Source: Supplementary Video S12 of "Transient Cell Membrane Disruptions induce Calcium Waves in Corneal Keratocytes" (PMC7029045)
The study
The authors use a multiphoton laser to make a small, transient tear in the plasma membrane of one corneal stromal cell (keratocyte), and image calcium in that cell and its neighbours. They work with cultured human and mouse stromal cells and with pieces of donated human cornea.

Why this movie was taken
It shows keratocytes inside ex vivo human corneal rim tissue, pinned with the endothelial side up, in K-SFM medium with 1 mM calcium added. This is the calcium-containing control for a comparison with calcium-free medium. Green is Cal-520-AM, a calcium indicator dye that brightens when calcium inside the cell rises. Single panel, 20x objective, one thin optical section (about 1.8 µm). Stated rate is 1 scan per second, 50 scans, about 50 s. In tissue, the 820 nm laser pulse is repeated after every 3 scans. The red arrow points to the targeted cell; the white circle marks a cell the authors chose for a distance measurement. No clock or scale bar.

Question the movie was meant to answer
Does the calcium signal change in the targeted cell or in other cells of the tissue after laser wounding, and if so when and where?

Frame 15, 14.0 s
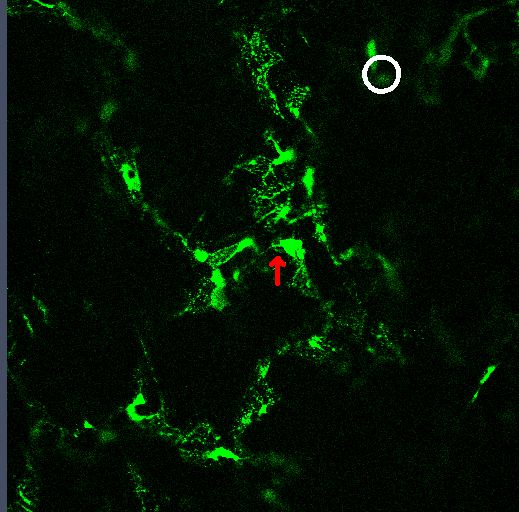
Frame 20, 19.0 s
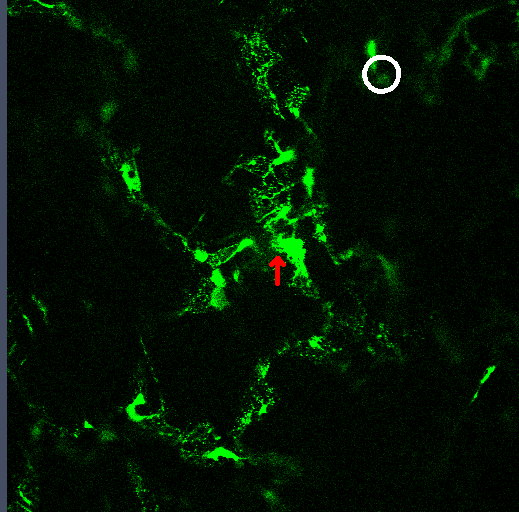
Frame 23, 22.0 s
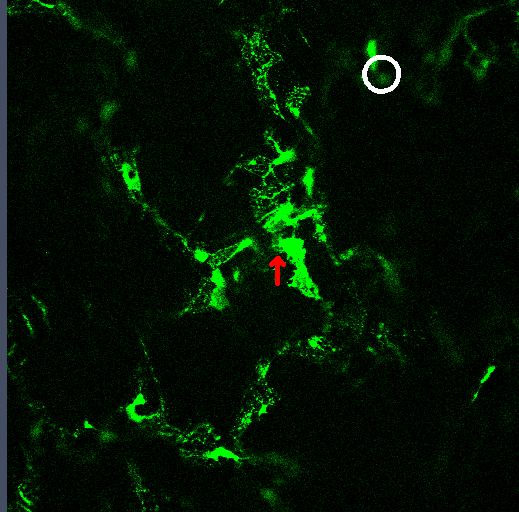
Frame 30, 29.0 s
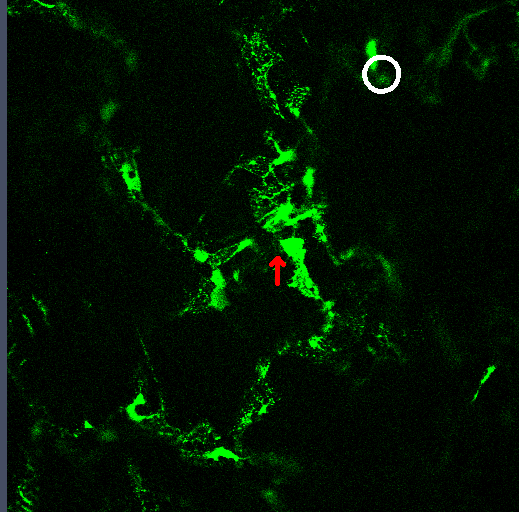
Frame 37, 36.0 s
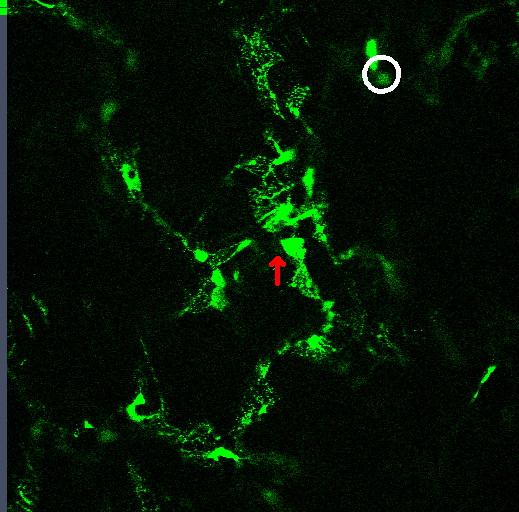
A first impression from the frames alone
The rod beside the circled cell brightens before the target does, so the circled cell's late rise may be handed over locally. Seen: the rod begins brightening about 13 s, before the target's first clear rise at 16 s, and keeps climbing. The adjacent circled spot rises slowly from about 26 s to about three times its start by 49 s and has not peaked. Both ramp gradually, unlike the abrupt steps near the wound. Inference: rod and spot could be one cell or a coupled pair, with calcium passing from rod to spot. The circled rise would then not measure how far the wound signal travelled. Slow ATP diffusion cannot explain a rod that starts before the target, unless earlier pulses released ATP without a visible target response. A slow local depth shift could also brighten both.

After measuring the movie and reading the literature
Distant cornea cells brighten before the wounded cell
In two of six films of donated human cornea, calcium was already rising in a small patch far from the laser spot before the wounded cell clearly responded, and the cell picked to mark how far the wound signal travelled lies in or touches that patch.

The movie asks how far a calcium signal travels from one laser-torn keratocyte in human corneal stroma. The authors circle the farthest responder. The first reader noticed that a rod beside that circle brightens before the target.

What cannot be tested comes first: there is no unpulsed recording, so whether remote activity is spontaneous or set off by early pulses is inference.

The rod's rise is real. It is up 20% by frames 14-16, above all 1,500 random patches (maximum 12%). The target jumps between frames 16 and 17, but its laser site creeps up 11-12% beforehand, crossing 10% in the same block as the circled area. So the rod leads the clear response only. The spot rises from about frame 27 and ends three times brighter. A diamond-shaped cell still farther out leads them all, doubles by frames 17-19 and fades. The order runs from outside in, and the patch is an island on the onset map.

A fixed grid, not chosen by eye, found early remote rises in 2 of 6 tissue movies: 11 of 214 tiles in S12 and 5 of 187 in S11, all in the patch by the circle, against 0 of 2,585 in the other four. Both positives are K-SFM movies; medium, donor and brightness cannot be separated.

Calcium-free S11 is the cleaner case. Tiles beside its circle are up 25-34% while its target is at 0%. The signal then moves round that cell and reaches the attached circled process at frame 42. That process itself lights well after the target, so a wound contribution to it is not excluded.

Drift is unlikely: nearby structures stay flat and the image moves 0.2 pixels or less. Signals step at the pulse interval, but so do falls in a remote cell, which suggests an imaging pause at each pulse and an unreliable clock. Handover from rod to spot is unproven: a dark gap separates them.

Figure 4a is built from these two movies, with rod and spot inside one printed circle. The tissue figures (4, 5, 9) plot no time course, and the text gives no onset criterion or unpulsed tissue baseline. This questions two examples, not the mean distances from 26 and 30 targets. Separating spontaneous from wound-evoked calcium is known in astrocytes; I found no report for keratocytes in human stroma. The deciding experiment is the same scans of the same field before any pulse.

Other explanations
1. Early pulses evoke remote cells without a clear target response, through ATP or an out-of-plane link (about 25%). For: pulses repeat every 3 scans; steps follow the pulse interval; S12 site creep. Against: S11 target at 0% while the patch rises; the farther diamond leads the nearer rod; no such patch in 4 of 6 movies. The step pattern does not decide it: falls step as well, including a far fading S11 cell (-18.1 of -20.3), which fits an imaging pause at each pulse (inferred), making nominal seconds unreliable.
2. Depth or focus shift (about 5%). For: thin section, no reference channel. Against: nearby structures flat or falling, shift 0.2 px or less, diamond rises then falls, onsets staggered.
3. Ordinary wave from the target (about 5% for rod and diamond; about 25% for a contribution to the late spot and to the late S11 circled process, whose timing alone permits it). Against: no visible path in plane and the neighbouring patch leads.
4. Display saturation: explains the rod's plateau, not its onset; the spot is mostly unsaturated. It may hide small rises in the brighter DMEM movies.

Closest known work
- Nearest: PMC9364045 (opened, passages). Laser lysis of one cell in an astrocyte line; records activity beforehand and separates spontaneous oscillations from wound transients. Same issue and the control missing here; differs in cell type and being a culture. Left as new: two example movies of keratocytes in human stroma where the farthest-responder circle sits in or beside an early patch.
- PMC7029045 (opened; source): same movies, circled rise reported as wound spread; no onset order.
- PMC11023258 (opened, passages): same group, corneal epithelium; oscillations after wounding; no pre-wound activity in the passages read.
- PMC7771078 (opened, passages): heart cultures; pre-ablation baselines, and signals from unconnected cells discarded in some cases.
- PMC5317010, PMC10750190 (search abstracts only): spontaneous intercellular calcium waves elsewhere.
No paper found on spontaneous keratocyte calcium activity in human stroma, in a limited open-access search.

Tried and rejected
- Drift or focus as cause: not supported.
- Pulse-aligned steps as proof of pulse-evoked calcium: falls step too. Using sample drift to time the pause failed, as drift was too small.
- Proving rod and spot are one cell: gap stays dark; blur could explain its small rise.
- A general claim for all tissue movies: rejected, 4 of 6 show no early patch.
- S27 onset map: many weak scattered regions; none passed the fixed-tile test by frames 14-16.

